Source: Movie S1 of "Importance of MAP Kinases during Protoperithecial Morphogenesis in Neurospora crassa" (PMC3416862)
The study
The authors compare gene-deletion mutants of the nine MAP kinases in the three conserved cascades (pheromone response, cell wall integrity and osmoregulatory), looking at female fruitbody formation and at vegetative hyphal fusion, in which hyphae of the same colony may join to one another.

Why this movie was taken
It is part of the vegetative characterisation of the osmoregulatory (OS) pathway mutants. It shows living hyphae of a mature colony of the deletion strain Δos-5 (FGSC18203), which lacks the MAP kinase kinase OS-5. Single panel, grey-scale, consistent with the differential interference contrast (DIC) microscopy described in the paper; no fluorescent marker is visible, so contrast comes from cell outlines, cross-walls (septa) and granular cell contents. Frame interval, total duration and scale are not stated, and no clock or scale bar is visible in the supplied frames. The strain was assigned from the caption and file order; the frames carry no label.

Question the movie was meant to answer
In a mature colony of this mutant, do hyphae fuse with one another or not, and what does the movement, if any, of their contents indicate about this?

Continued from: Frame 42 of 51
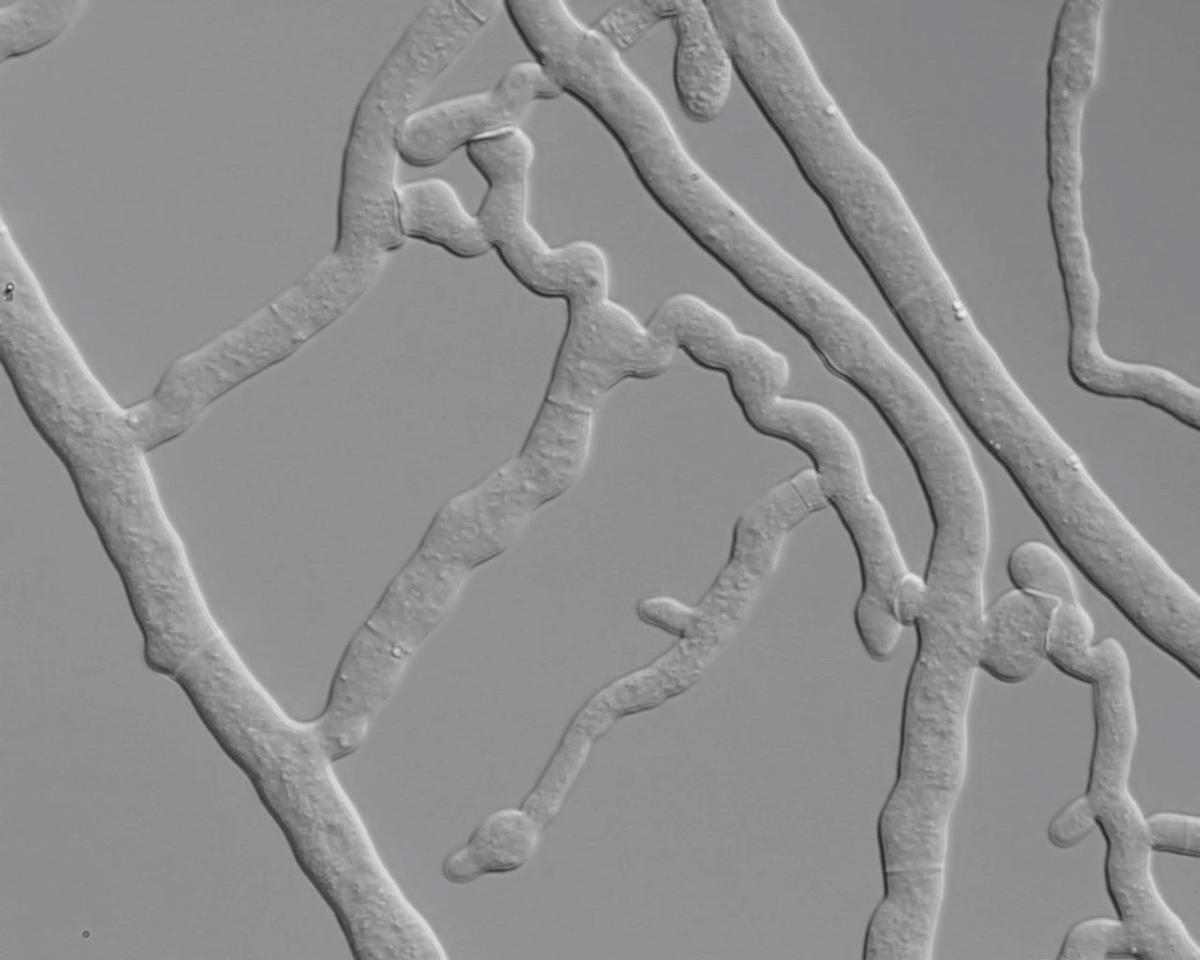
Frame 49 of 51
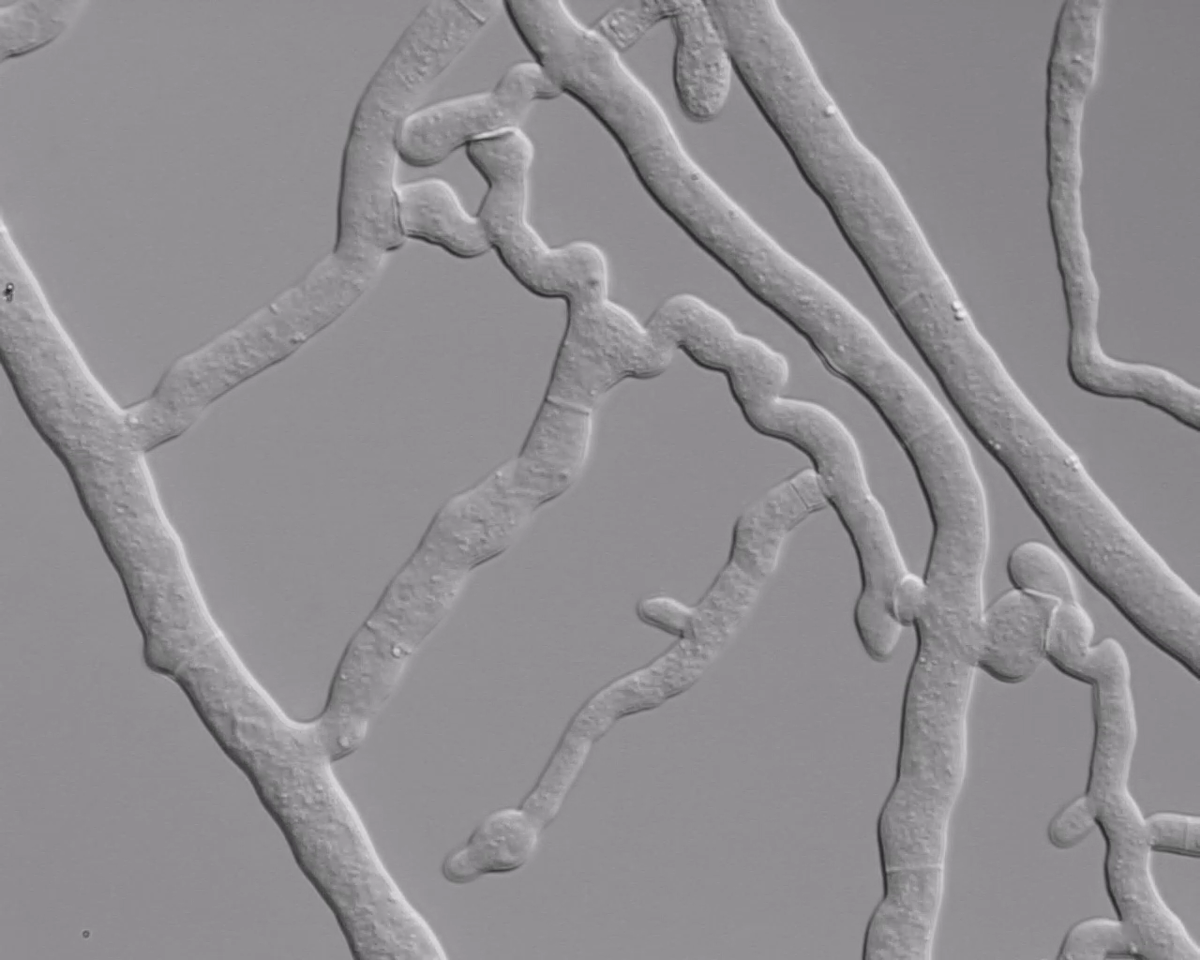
The mutant's trunks and cross-branches keep streaming without building a new connection. In the left-hand trunk, matched granules drift the same way as before, from the lower cross-branch toward the upper one. Fine granules in the lower cross-branch are replaced between frames on both sides of its septum, with at most a weak drift toward the trunk. That cross-branch joins the trunk to the winding bridges, whose turnover is equally fast, so the trunk and bridges probably belong to one flowing circuit. The flow through each bridge is too fast or too irregular at this frame spacing for its direction to be read.

At the end, contents below the left trunk's septum look more elongated and ridge-like, perhaps because tubular vacuoles have been carried through or moved into focus.

The knob, its neighbouring lobes and the winding branch's contacts keep their boundaries. The blind arms and the central trunk above the knob remain slow beside the fast bridges. The contacts at the upper-left hypha and the knob therefore behave like completed, open fusions made without OS-5.

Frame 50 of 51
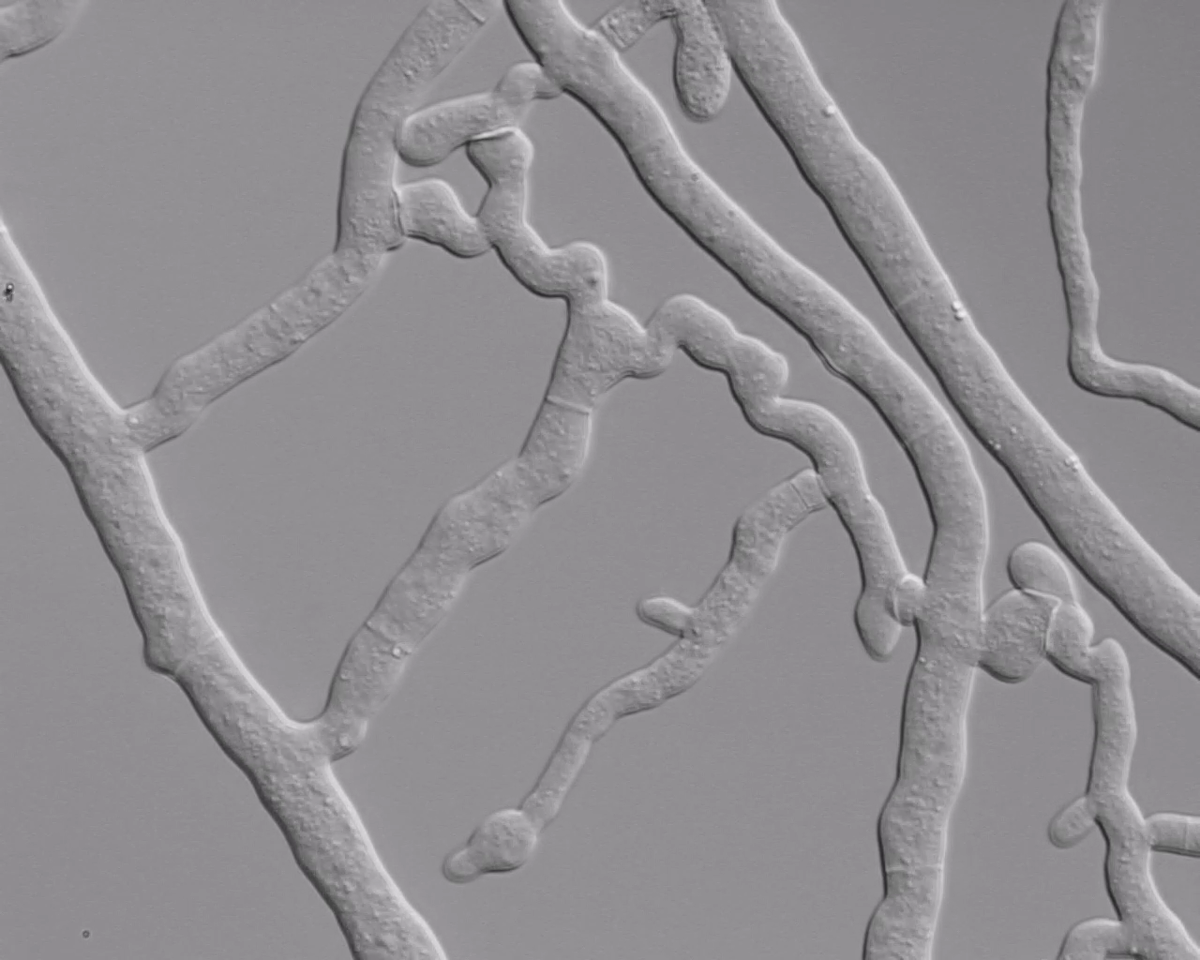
The mutant's upper cross-branch keeps its cytoplasm mobile right up to the last frames: its fine granules take a new arrangement on both sides of its cross-wall within one frame, while the larger granules at its base and beside the septum stay lodged. The granules do not pile up against that septum, which fits an open pore. This branch runs on into the upper-left hypha and stays fast as far as the bridge's contact, so it is probably one limb of the flowing circuit.

The elongated, ridge-like contents below the left trunk's septum have given way to ordinary granular texture. If those were tubular vacuoles, they were moving through or briefly in focus, not a lasting reorganisation.

The knob, lobes and winding branches do not change. The Δos-5 hyphae are alive and share cytoplasm through a network that very probably includes fusions completed before filming, although no single granule has been followed across a contact.

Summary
A *Neurospora* colony is a network of turgid, septate hyphae in which septal pores and, in wild type, fusion bridges let compartments share cytoplasm. Bulk flow and motor transport move the contents. The frames carry no clock, so times are frame numbers. From frame 1 to 50, the Δos-5 hyphae stayed granular and intact, and their cytoplasm streamed. Matched granules drifted one way throughout: along the right-hand trunk on both sides of its septum, up the left-hand trunk, and up the central trunk toward the knob. In the cross-branches and winding bridges the fine granules were replaced every frame, mostly too fast to give a direction. Blind branches, the central trunk above the knob and the upper-left hypha beyond its contact changed more slowly. Larger granules stayed lodged near septa and branch bases. The architecture did not change: no tip visibly extended, no branch formed, and no contact opened or closed. The mutant therefore streams cytoplasm without OS-5, in a network already built before filming.

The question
The movie supports yes: hyphae of this mutant have fused. No fusion event is filmed, but the streaming marks open connections. Along the upper-left hypha, fast turnover switches to slow at the bridge's contact, with no septum visible there. The central trunk is fast from the knob downward and slow above, although the upper trunk already begins to quicken on approaching the knob. The winding branch and the upper bridge are fast up to these contacts, while their own blind arms are slow. Cytoplasm rising in the lower central trunk meets slow contents above, so it probably leaves sideways, through the knob or the swollen lobe. The same streaming criterion is used for wild type (PMC3068686), and the paper's caption describes this strain as fusing successfully. Limits: no single granule was followed across a contact, direction within the bridges is unread, and the movie has no wild-type hyphae.

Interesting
First, lines persist at contacts that cytoplasm appears to cross. The pore may be narrower than the contact, leaving a rim of wall, or walls may overlap in depth. Confidence is moderate to high for exchange, low for pore size. Test with wall and membrane dyes in optical sections, and photoactivatable GFP on one side of a contact.

Second, the bridges seem to redirect flow: parts of two hyphae beyond a bridge are slow while the cross-links stream. Fusions may create shortcuts that leave some segments nearly stagnant. The contrast is clear; the rerouting is a guess. Test by severing one bridge with a laser and seeing whether the slow segments speed up.

Third, turnover drops across two closely spaced septa where a blind side branch meets the winding hypha. The pores may be plugged, or the branch may merely lack an outlet. Confidence is high for the drop, low for plugging. Test with tagged HEX-1 to mark Woronin bodies, and photobleaching across the septa.

